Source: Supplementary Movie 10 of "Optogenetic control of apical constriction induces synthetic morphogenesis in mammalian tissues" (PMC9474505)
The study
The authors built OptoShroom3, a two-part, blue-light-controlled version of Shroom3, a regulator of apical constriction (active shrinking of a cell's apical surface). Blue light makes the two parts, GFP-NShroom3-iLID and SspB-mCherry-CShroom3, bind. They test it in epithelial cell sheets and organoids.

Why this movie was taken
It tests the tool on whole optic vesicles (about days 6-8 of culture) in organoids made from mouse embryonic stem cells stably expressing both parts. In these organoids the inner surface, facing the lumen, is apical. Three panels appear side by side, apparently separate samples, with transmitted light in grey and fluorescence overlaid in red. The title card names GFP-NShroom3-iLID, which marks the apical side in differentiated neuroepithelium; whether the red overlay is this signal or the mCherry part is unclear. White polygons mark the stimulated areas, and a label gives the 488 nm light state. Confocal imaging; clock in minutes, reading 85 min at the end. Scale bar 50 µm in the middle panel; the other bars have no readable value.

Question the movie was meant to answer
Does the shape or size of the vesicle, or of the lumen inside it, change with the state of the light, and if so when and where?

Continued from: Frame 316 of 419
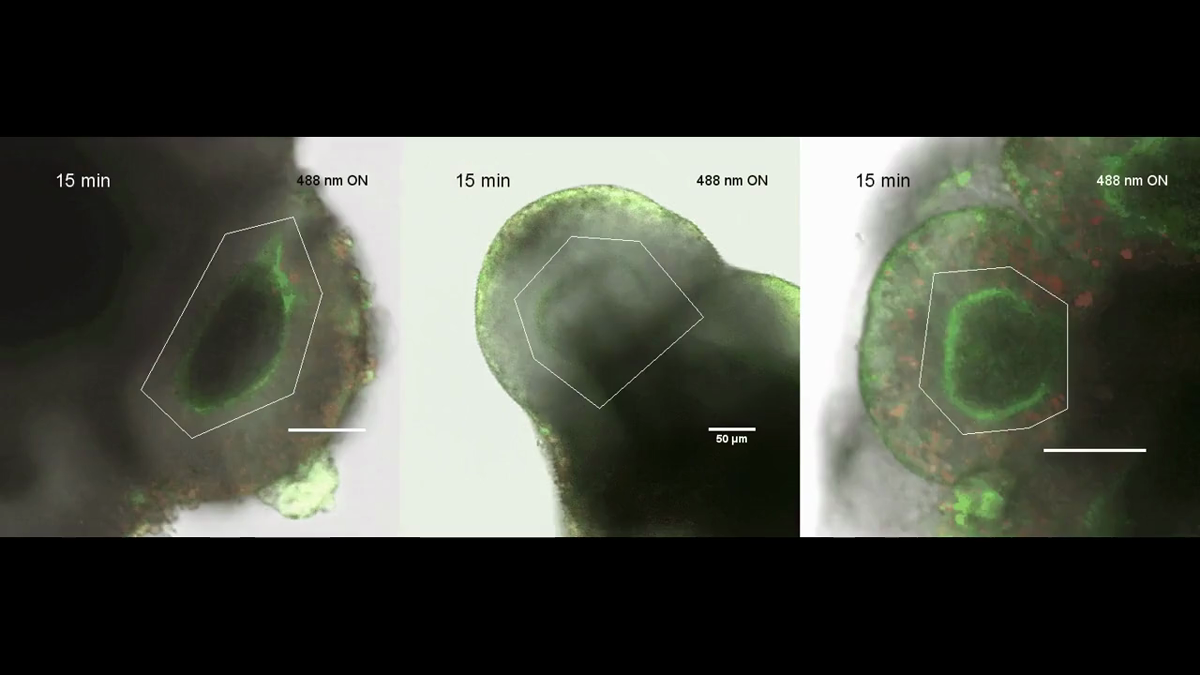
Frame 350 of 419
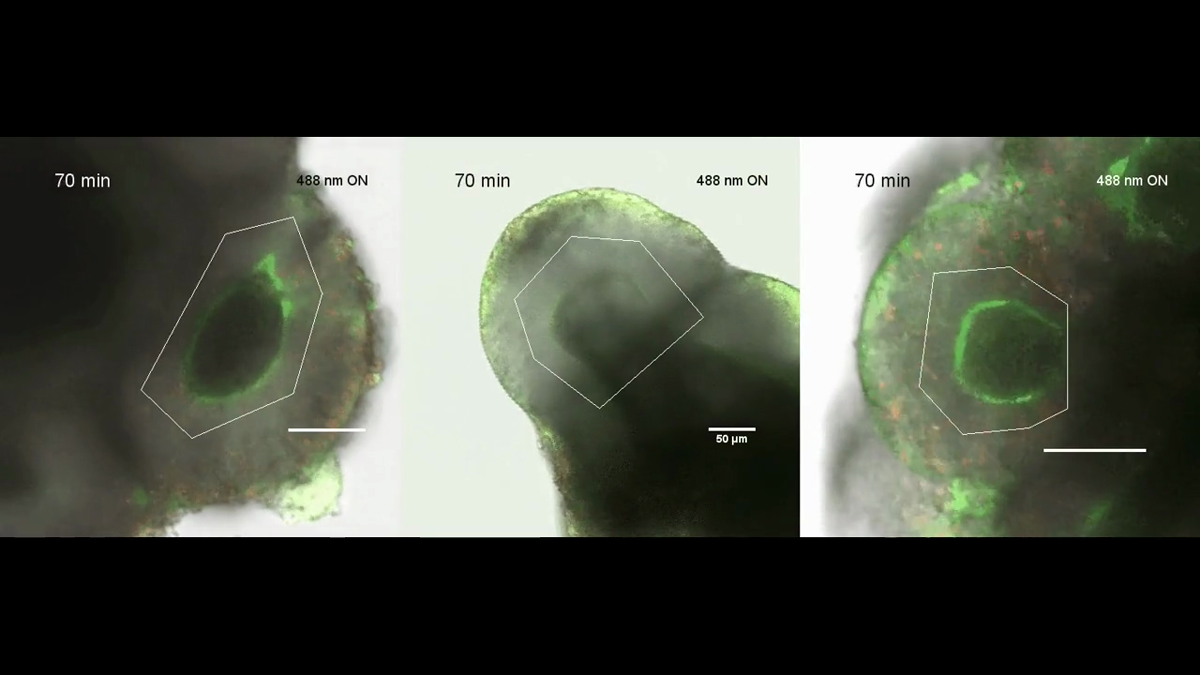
The neuroepithelium probably keeps constricting apically for as long as the light stays on, fastest at first. This is the same light period replayed, so it refines the timing without adding a second response. In the third vesicle, the lumen loses about 40% of its total height reduction by 25 min and about half by 30 min, pauses briefly around 35–45 min, then shrinks slowly until 70 min. The first lumen responds faster: about 60% of its shortening is done by 25 min, and little follows after 45 min. That would fit rapid myosin activation followed by slower yielding as fluid leaves or cells rearrange.

The third vesicle's GFP-NShroom3-iLID lining brightens on the free side without becoming narrower, perhaps because the same apical protein is packed into less surface; a focus shift could contribute, since the basal margin also brightens late on. In the first vesicle, the apical cleft at the upper tip shortens, but most of the lumen's own shortening comes from the opposite end. The middle cavity's free-side edge, marked by its faint GFP arc, moves inward about three times as far as the basal contour, strengthening the earlier tentative reading. SspB-mCherry-CShroom3 still shows no distinct apical band.

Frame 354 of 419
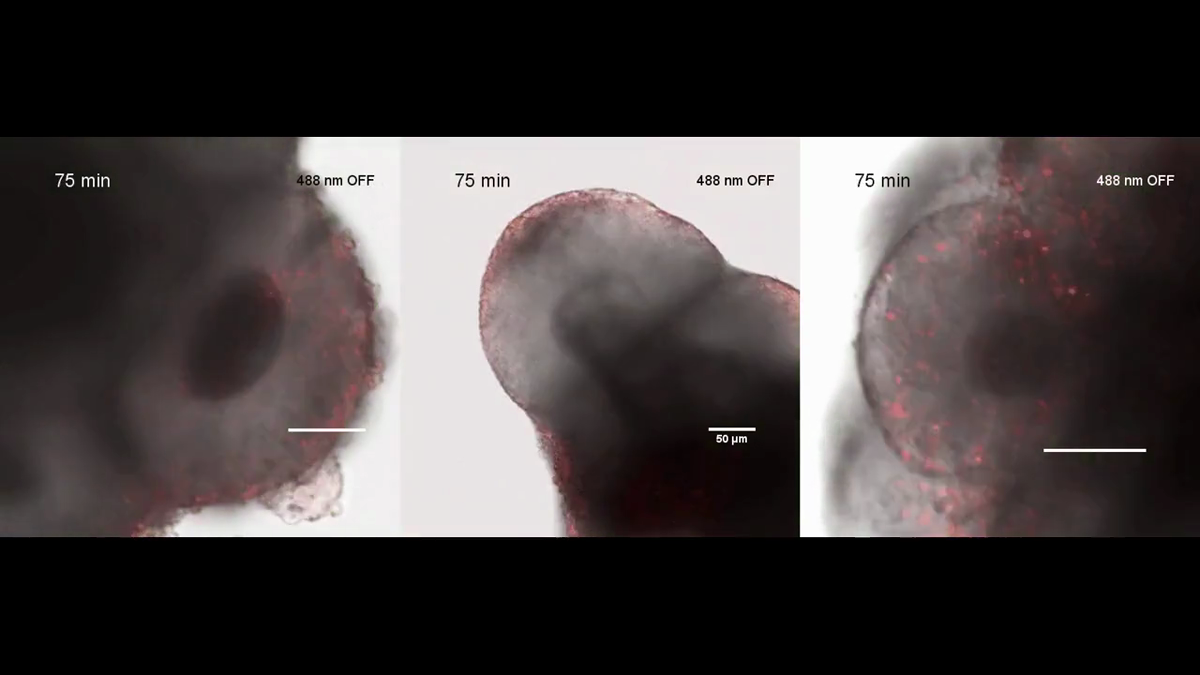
The neuroepithelium still holds its constricted shape just after light-off, but the tool may still be partly joined. This replays the same 70-to-75 min transition and adds no independent test. The first lumen remains short and rounded, the middle cavity's free-side edge has not moved outward, and the basal contour of the third vesicle stays in place. The third lumen's dark edge falls close to the inner face of its former apical lining, so any reopening must be slight.

SspB-mCherry-CShroom3 is faintly visible beside the first lumen's upper tip, where GFP-NShroom3-iLID was brightest, and it exceeds the signal seen there before light, when GFP was also absent. This is the first apical gathering that loss of the overlying GFP cannot simply explain, so it is probably a recruited pool that has not yet dispersed. The opposite end of the lumen and the third vesicle show no such band.

iLID and SspB separate with a half-time of about 20 s (PMC10393062), so a surviving pool suggests that this image follows the last light closely. The held shape therefore shows only that tissue does not spring open at once; phosphorylated myosin, compacted actin and displaced fluid would slow it further.

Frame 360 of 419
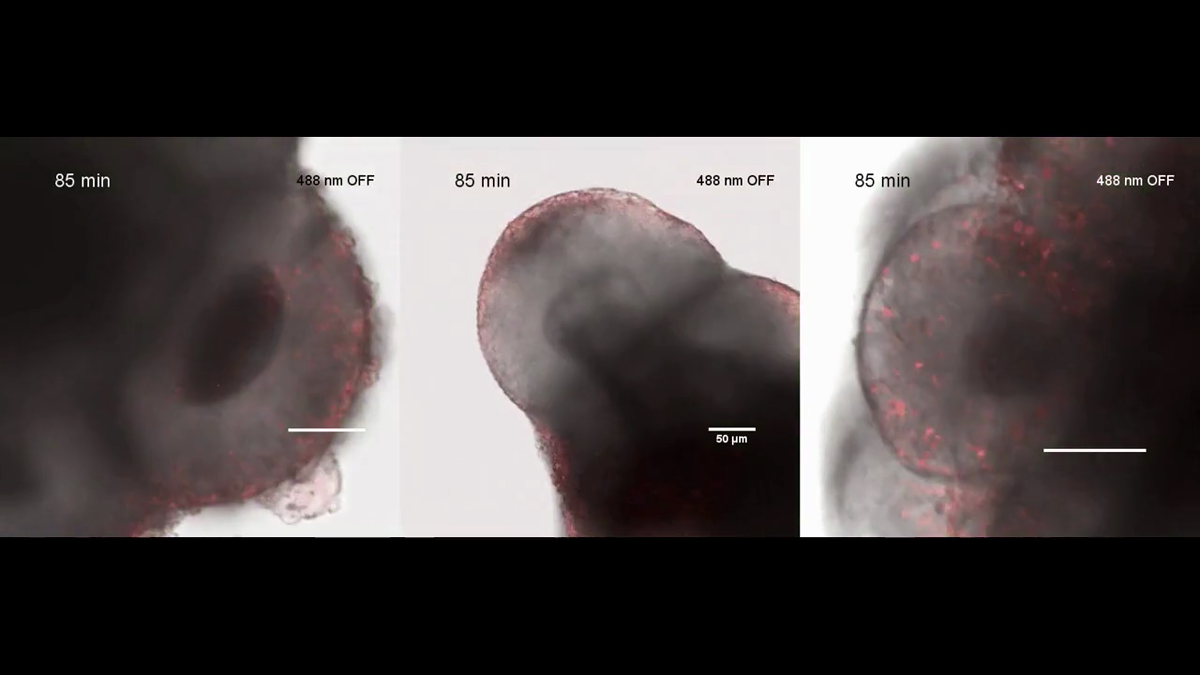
The neuroepithelium partly relaxes in the dark, and the apical pull is probably fading because the tool has come apart. This replays the same recovery, so it adds detail rather than a second test. The first lumen lengthens again at both ends, mostly by 80 min, then nearly holds. It narrows slightly as it lengthens, so it becomes more oval without gaining cross-section. The middle cavity's free-side edge moves outward over the same step, farther than its basal contour. The third lumen shows no reopening.

The faint SspB-mCherry-CShroom3 beside the first lumen's upper tip falls close to its pre-light level by 80 min, while the neighbouring wall signal stays the same. Simple unmasking by loss of GFP would predict a steady signal, so the fading favours a recruited pool dispersing, presumably with its Rho kinase. A companion movie of the same organoids agrees: its apical mCherry band is present at 75 min and gone at 80 min. A focus shift could also dim the signal, and the third vesicle's puncta do rearrange. Falling myosin activity would then let wall elasticity lengthen the lumen, while the missing area probably waits for fluid to return.

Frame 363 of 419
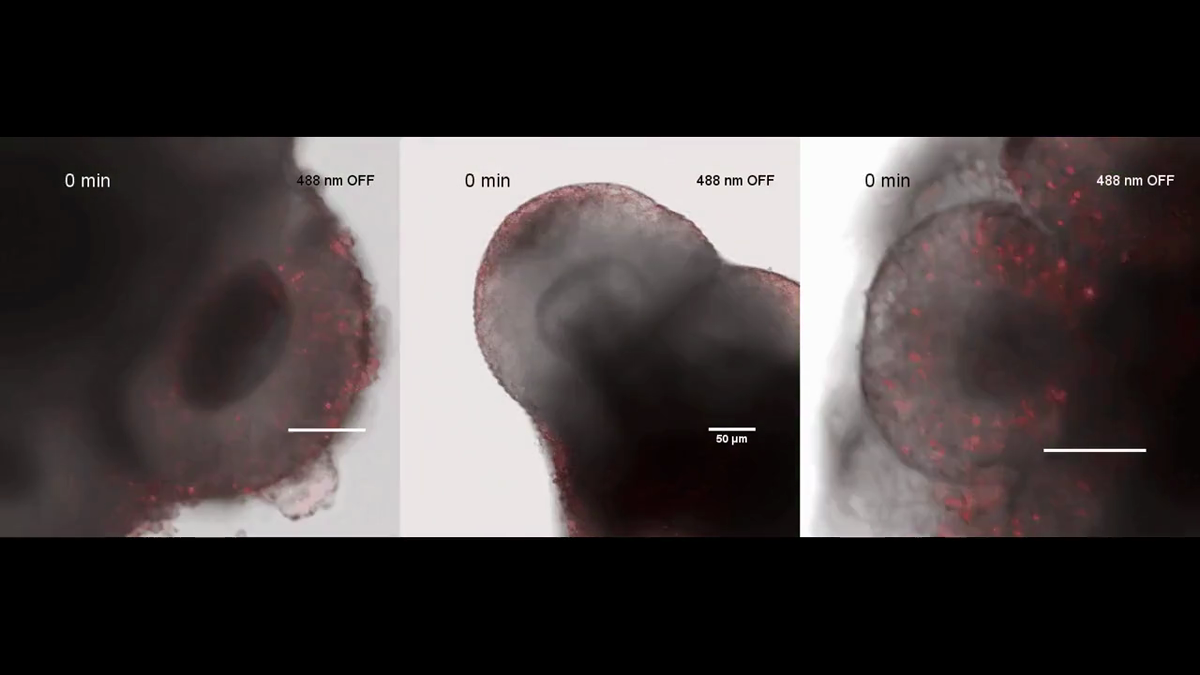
The recording loops back to its pre-light state at 0 min, so this jump is no tissue event. It again suggests that the neuroepithelium relaxed only partly after ten minutes in the dark. The first lumen is slightly longer and clearly wider at 0 min than at 85 min, so its cross-section was still roughly 15% below baseline, with width contributing more of the gap than length. The middle cavity's free-side edge also lies slightly farther out at 0 min, by more than its basal contour differs, so whole-vesicle drift does not fully explain the gap.

The third vesicle agrees: its dark lumen edge on the free side lies farther from the centre at 0 min, and its wall is thinner. It is weaker evidence, because rounded cell profiles along the basal margin are clear only at 0 min and the SspB-mCherry-CShroom3 puncta differ throughout, so the imaged plane may have changed. Lasting constriction therefore rests mainly on the first vesicle, perhaps through slowly disassembling actomyosin or lumen fluid not yet replaced.

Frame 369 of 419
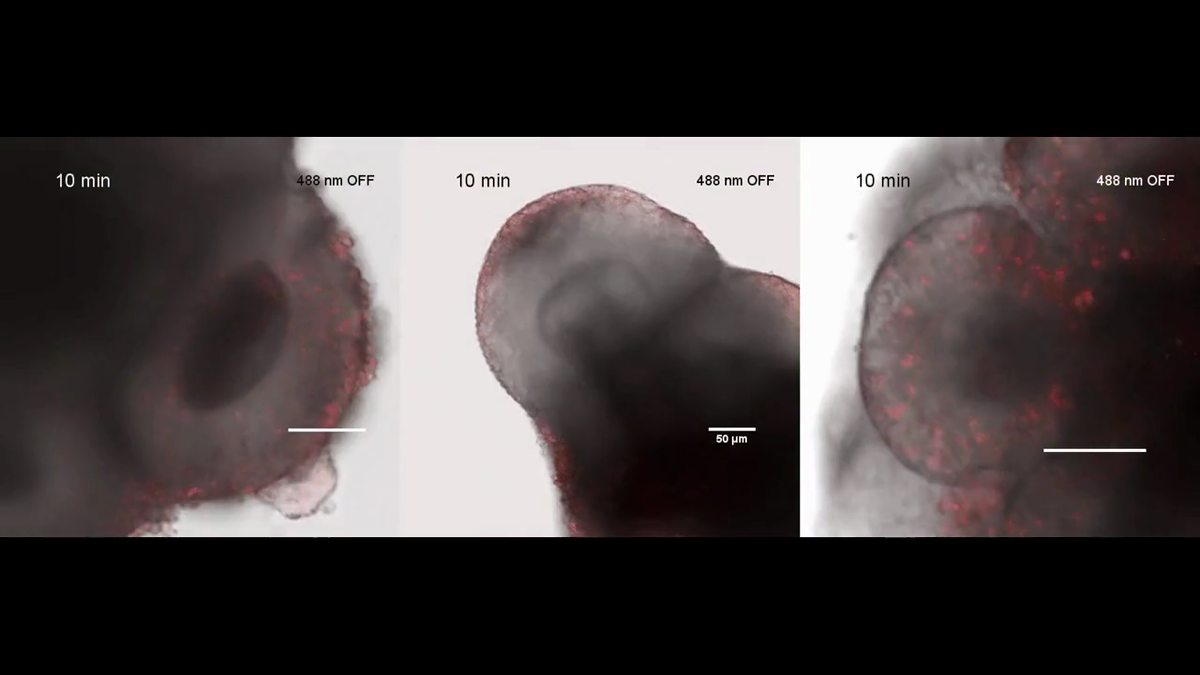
The neuroepithelium holds its resting balance of wall tension and lumen pressure through this replayed dark baseline, which adds no independent test. The first vesicle's lumen keeps its length and oval outline over the ten minutes, and the middle cavity's free-side edge stays put. The first lumen does narrow by a few percent before any light arrives, so part of its smaller width at the end of the recording may come from a slow trend unrelated to OptoShroom3.

The third vesicle is quiet only in its overall contour. The rounded cell profiles along its basal margin, clear at 0 min, become less distinct, and SspB-mCherry-CShroom3 puncta rearrange mostly in the first five minutes. A small focal shift would explain both, though cell movement could contribute. This shift begins before any light, so a changed plane later in the recording need not be a result of stimulation.

Beside the first vesicle's basal margin, a pale, blister-like protrusion keeps its general outline, probably a loose or dying cell. The lumen does not respond to it.

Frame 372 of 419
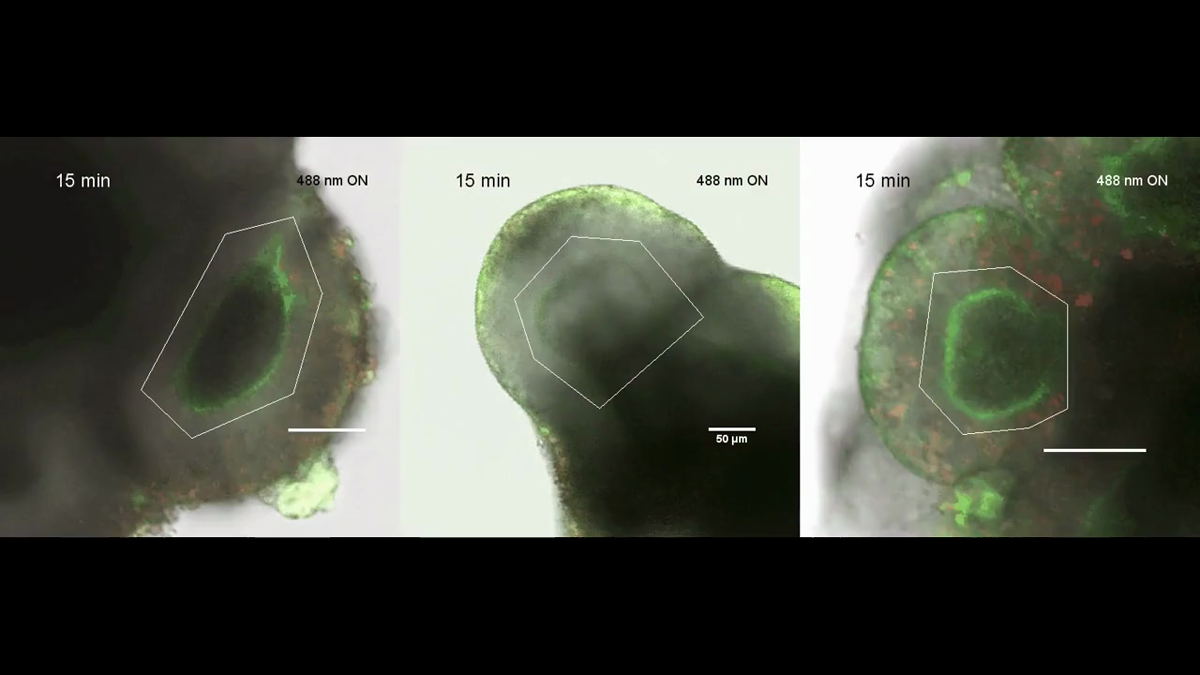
The neuroepithelium has not yet visibly constricted as the replay reaches the first lit time point. The first lumen and all outer contours hold, although the tool's halves have probably begun to couple. This adds no second test.

In the third vesicle, many mid-wall SspB-mCherry-CShroom3 puncta keep their places across the light switch, so the imaged plane is probably steady here. None moves toward the apical band of GFP-NShroom3-iLID, which suits lysosomes or aggregates rather than a freely recruitable pool. Any soluble CShroom3 that binds apically may be too dim to see.

The middle cavity has a faint GFP-NShroom3-iLID arc on its free side, which supports this being an apical lumen edge.

The blister beside the first vesicle fills with signal instead of showing an apical line. This fits a loose cell that has lost polarity, or autofluorescent dying material, outside the stimulated region.

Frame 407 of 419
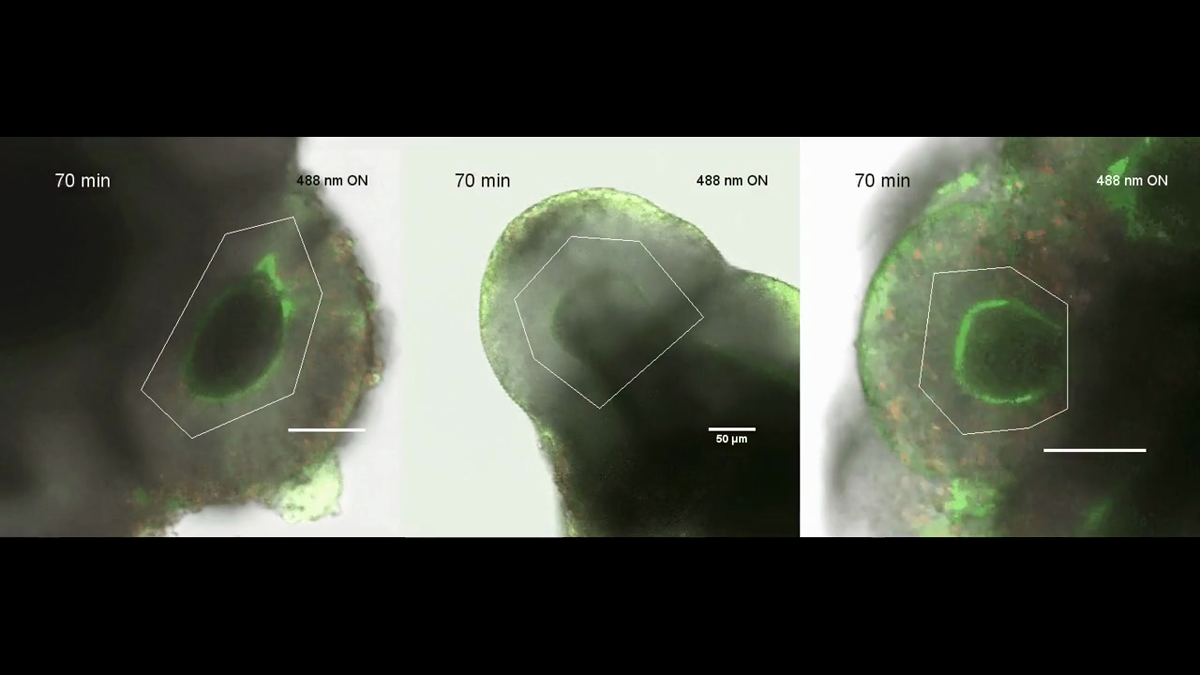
The neuroepithelium again constricts around its lumens under sustained light; this is the same light period replayed, so it sharpens the mechanism without adding a test. In the third vesicle, the opposite ends of the GFP-NShroom3-iLID lining move inward by similar amounts and the free side follows, so the lumen closes concentrically, as hoop-like apical tension would predict and simple sideways drift would not. About half of the height loss comes by 30 min; the rest is slower and continues to the end.

The free-side wall thickens by slightly more than a tenth while its basal contour stays put. Simple geometry can explain this: losing a fifth of the lumen's width in every direction would halve its volume, but such a small lumen would draw the outer surface in by only a percent or two. The basal surface need not bulge.

The first lumen's cleft gathers into a short, thick knot, mostly by 30 min, probably as facing apical surfaces shorten. SspB-mCherry-CShroom3 still forms no apical band.

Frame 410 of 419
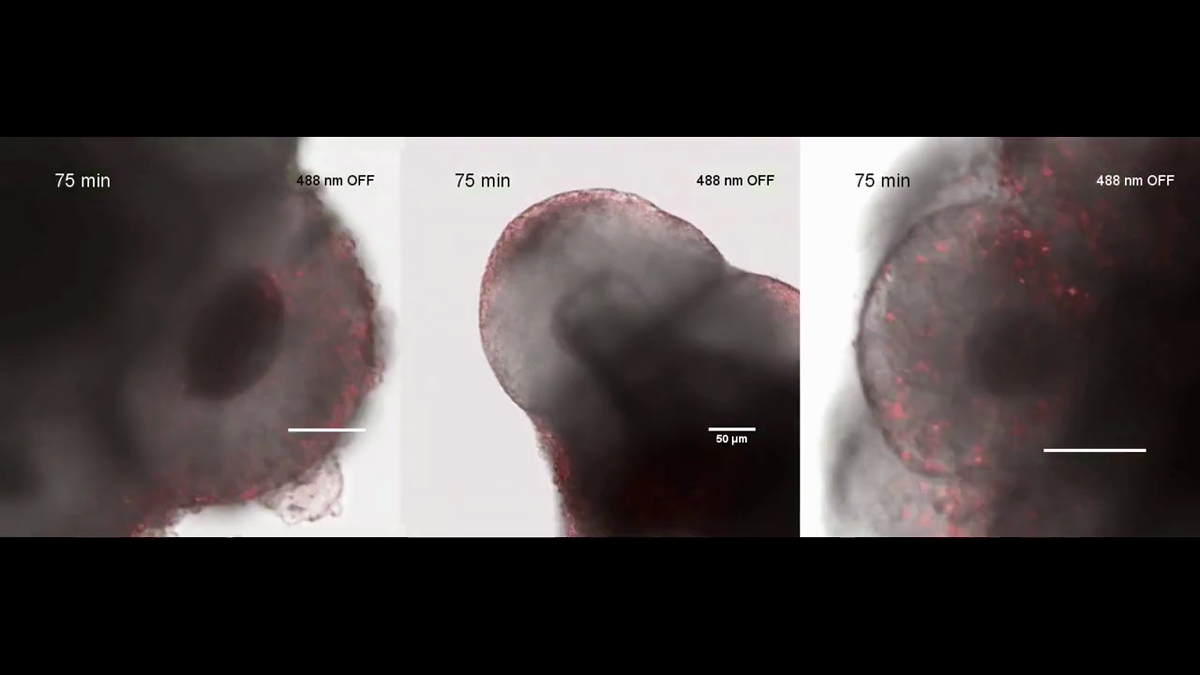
The neuroepithelium stays constricted at the first dark time point, so the apical surfaces have not yet measurably let go. This is the same light-off step replayed, so it adds no independent test. The first lumen stays short and rounded, and the middle cavity's free-side edge holds.

The third vesicle adds a useful check: several SspB-mCherry-CShroom3 puncta near its basal side, and a small bump on the basal contour, keep nearly the same places across the switch. The imaged plane therefore probably stayed steady, and the lumen's dark edge, still at the inner face of its former GFP-NShroom3-iLID lining, supports a held constriction. On the free side that edge lies about 10% closer to the lumen centre than it did in the dark before light. Its blur still limits this.

The first lumen's faint SspB-mCherry-CShroom3 tip signal is stronger than in the pre-light dark, so it is probably a recruited pool and not only one unmasked by loss of GFP. If so, Rho kinase may still be held apically here, and the shape need not yet depend on slow myosin decay or slow fluid return.

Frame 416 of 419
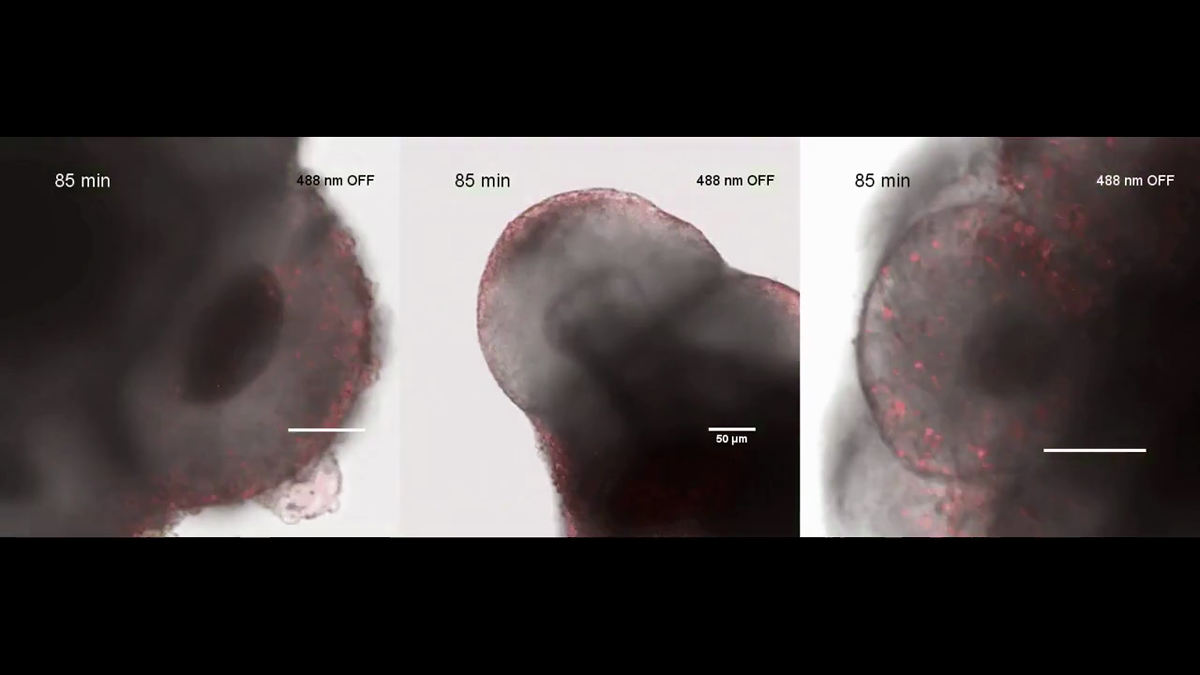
The neuroepithelium partly relaxes in the dark, as the apical pull probably decays behind the tool's uncoupling. This replayed recovery adds detail, not a new test. The first lumen lengthens mostly by 80 min, with only a slight gain by 85 min, regaining most of what it lost along its long axis. It narrows by about 5% over the same time, so its cross-section stays roughly 15% below baseline: the lumen recovers its shape before its size. The middle cavity's free-side edge also moves outward, more than its basal contour. The third lumen shows no reopening, its free-side dark edge staying about 10% inside its pre-light place.

The band of SspB-mCherry-CShroom3 beside the first lumen's upper tip fades, while clusters along the basal margin keep their positions and roughly their brightness. General bleaching or a large focus shift would not spare those clusters, so release of an apically recruited pool becomes likelier; a companion movie of the same organoids loses its apical mCherry band in the same interval. Overall, the vesicles show light-associated lumen shrinkage and incomplete, uneven reversal; their outer shape changes little.

